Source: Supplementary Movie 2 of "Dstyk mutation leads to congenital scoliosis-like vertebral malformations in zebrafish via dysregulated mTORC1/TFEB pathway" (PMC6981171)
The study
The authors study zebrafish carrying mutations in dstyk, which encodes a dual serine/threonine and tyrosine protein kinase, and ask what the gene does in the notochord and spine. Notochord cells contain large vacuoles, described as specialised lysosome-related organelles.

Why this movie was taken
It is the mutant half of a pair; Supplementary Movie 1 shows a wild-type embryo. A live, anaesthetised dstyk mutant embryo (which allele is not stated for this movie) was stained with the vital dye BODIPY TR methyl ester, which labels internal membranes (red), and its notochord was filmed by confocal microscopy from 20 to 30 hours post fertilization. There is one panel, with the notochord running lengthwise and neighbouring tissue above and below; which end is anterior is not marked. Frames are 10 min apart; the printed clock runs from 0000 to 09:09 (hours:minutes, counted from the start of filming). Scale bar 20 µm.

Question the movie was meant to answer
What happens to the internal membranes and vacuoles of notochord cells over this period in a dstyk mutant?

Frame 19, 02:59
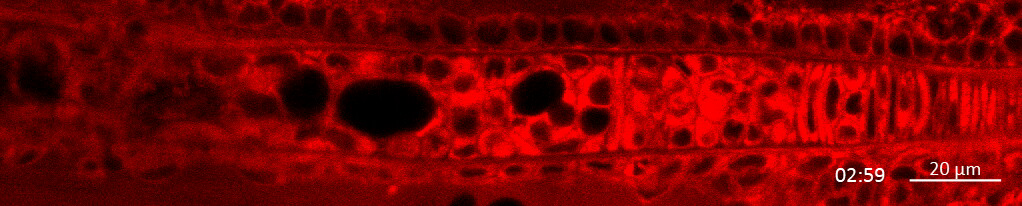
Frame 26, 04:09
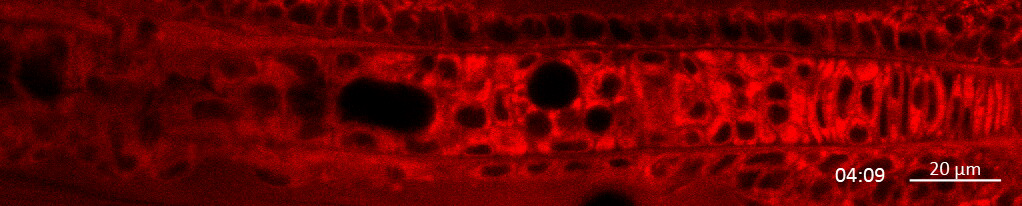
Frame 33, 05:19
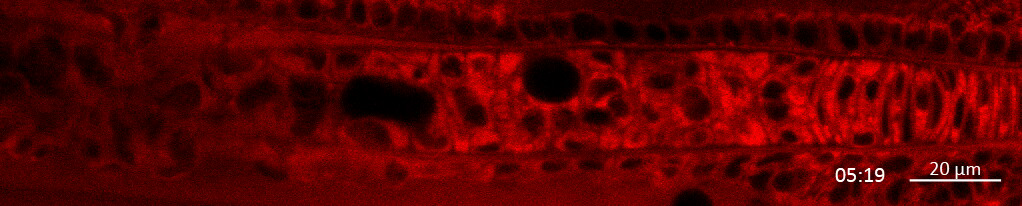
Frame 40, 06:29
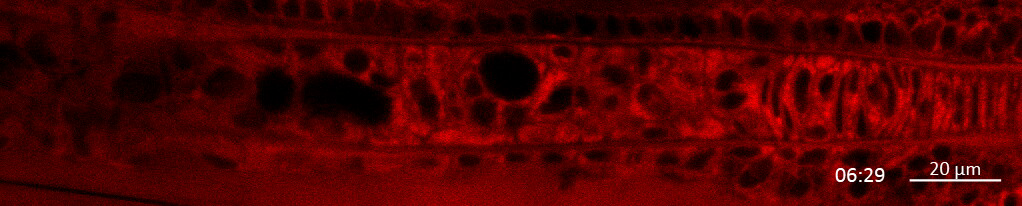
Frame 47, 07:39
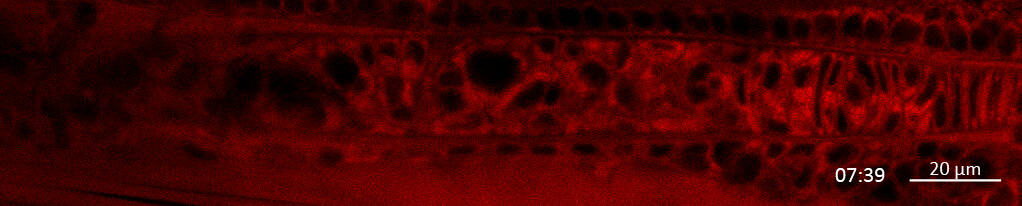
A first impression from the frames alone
A small vacuole takes shape from an irregular, lobed precursor in about 20 minutes, far faster than it later grows. Seen: an irregular dark spot at 05:09-05:19 becomes lobed at 05:29 and a smooth circle of about 5 µm at 05:39, with a smaller dark companion touching it that can still be found at 06:09 and probably 06:29. From the notes' sizes, and if it is a sphere, going from 2 to 5 µm in 20 min adds about 60 µm³ and 65 µm² of membrane, a rate of membrane gain roughly three times that of its later growth to 8 µm. Inference: the jump suits coalescence of ready-made compartments better than steady filling, so some fusion may still work here while the companion stays docked. Entry into the section would give the same picture.

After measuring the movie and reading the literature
Small vacuole's sudden appearance remains unexplained
In one dstyk-mutant zebrafish notochord one small dark patch becomes a round compartment of about 4 to 5.5 micrometres within 20 to 30 minutes, and this single-slice movie cannot tell whether small vesicles merged, the compartment grew, or a ready-made one came into the slice.

First, what failed. The first draft blamed a shifting image slice; a test run afterwards did not support a general shift. In the windows when the body forms, 6 of 34 tracked neighbours changed size markedly (18%), no more than in quiet windows (72 of 385, 19%), although the same test detects a later slice jump (19 of 48, 40%). Whole-frame correlation is also ordinary. The artefact is therefore only the leading option, at about 0.45.

Zebrafish notochord cells normally each inflate one big vacuole; dstyk mutants keep many small compartments. In one body in one mutant embryo, an irregular dark spot beside the largest vacuole (05:09-05:19) becomes lobed (05:29), then a smooth circle with a companion (05:39). That is seen. Its diameter goes from about 3 to 4.3 µm measured all round, or 3.1 to 5.5 µm on the side clear of neighbours. The claimed threefold speed is not established: the first sizing gives 1.1-2.3 times the later membrane gain and 0.7-1.4 times the volume gain; the second favours a sharper step.

Signs of movement remain. The vacuole to the left changes from hazy to black between frames 33 and 36, the largest vacuole's edge softens and sharpens, an earlier spot here faded at 28-30, and the object itself turned faint and irregular at 41-42 and round again at 43-44. But in 3 of 5 blurred episodes it stayed round, its width barely fell at 41-42, and a neighbouring disc kept its size. Local movement of this body would fit; it is inferred.

Merging (about 0.25) and simple filling or rounding (about 0.22) stay open. The companion persists, and no moment of merging is resolved. The body is probably a vacuole, since it later becomes nearly black and about 7 µm wide, but at first it is as grey as a probable nucleus.

In wild type no such event was established (0 of 1 movie); round bodies that were small 20 minutes before occur there in 4 of 58 observations, against 11 of 197 in the mutant.

The source paper says most small vesicles in the mutant did not fuse; its stills follow no single vacuole. The nearest study, PMC7012607, reports docked compartments and no obvious fusion in 18 h in dstyk mutants, later in development and with the main vacuole. What could be new is one possible early merger among small compartments. Cause and mechanism are untested; a fast z-stack with a vacuole-membrane marker is needed.

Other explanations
Coalescence of ready-made compartments (about 0.25). For: lobed at 34, round at 35; no general shift detected; large early step in the a check sizing. Against: companion persists, no two-into-one moment at 10 min sampling, content mixing untested, rate excess depends on sizing.
Filling or rounding-up of one compartment (about 0.22). For: a check diameters rise fairly steadily from 33 to 47; grow-ins outnumber vanishings in the census, 11/197 against 5/190, where pure movement in and out would tend to balance. Against: lobed stage; bodies in successive frames are not independent.
The early circle is a nucleus (about 0.06). For: core 0.19-0.25 of background at 35-39, like a nearby probable nucleus (0.23-0.33), while large vacuoles are 0.00-0.02. Against: nearly black and about 7 µm from frame 47, if identity held through 41-42 and 45-46. No nuclear marker.
Splice, repeat or saturation (about 0.02): saturation under 1% by then, no jump in correlation.

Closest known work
PMC7012607 (eLife 2020; opened, passages), the nearest: GFP-Rab32a light-sheet imaging. In wild type small vesicles fuse with the main vacuole, and about 5 µm pre-vacuolar compartments dock for about 2 h and fuse after 2 h more; dstyk (spzl) mutants show docked compartments and no obvious fusion in 18 h. Same: gene, organelle, roughly 5 µm bodies, lasting contacts. Differs: 48-65 hpf, vacuole-membrane marker, fusion with the main vacuole. Left as new: at most one possible early merger among small compartments in a mutant, not demonstrated.
PMC6981171 (source; opened): same movie, aggregate statement only.
PMC8327291 (abstract only): vacuolation and axis elongation.
PMC3575538 (tried from memory): not in the open collection.

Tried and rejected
My first draft called this a focus artefact at 0.75. The census of neighbouring bodies, run afterwards, did not support a general shift, so that label is withdrawn. Blurred-disc fitting was rejected for frames 34-37 because it absorbed the companion and big vacuole. The automatic grow-in census missed the target (a check crashed); 5 of its 11 mutant grow-ins fall at frames 40-47, when the section jumps, but 6 do not. I first examined the wrong spots. Could not be run: z-position, membrane or nuclear marker, content mixing, sampling faster than 10 min.

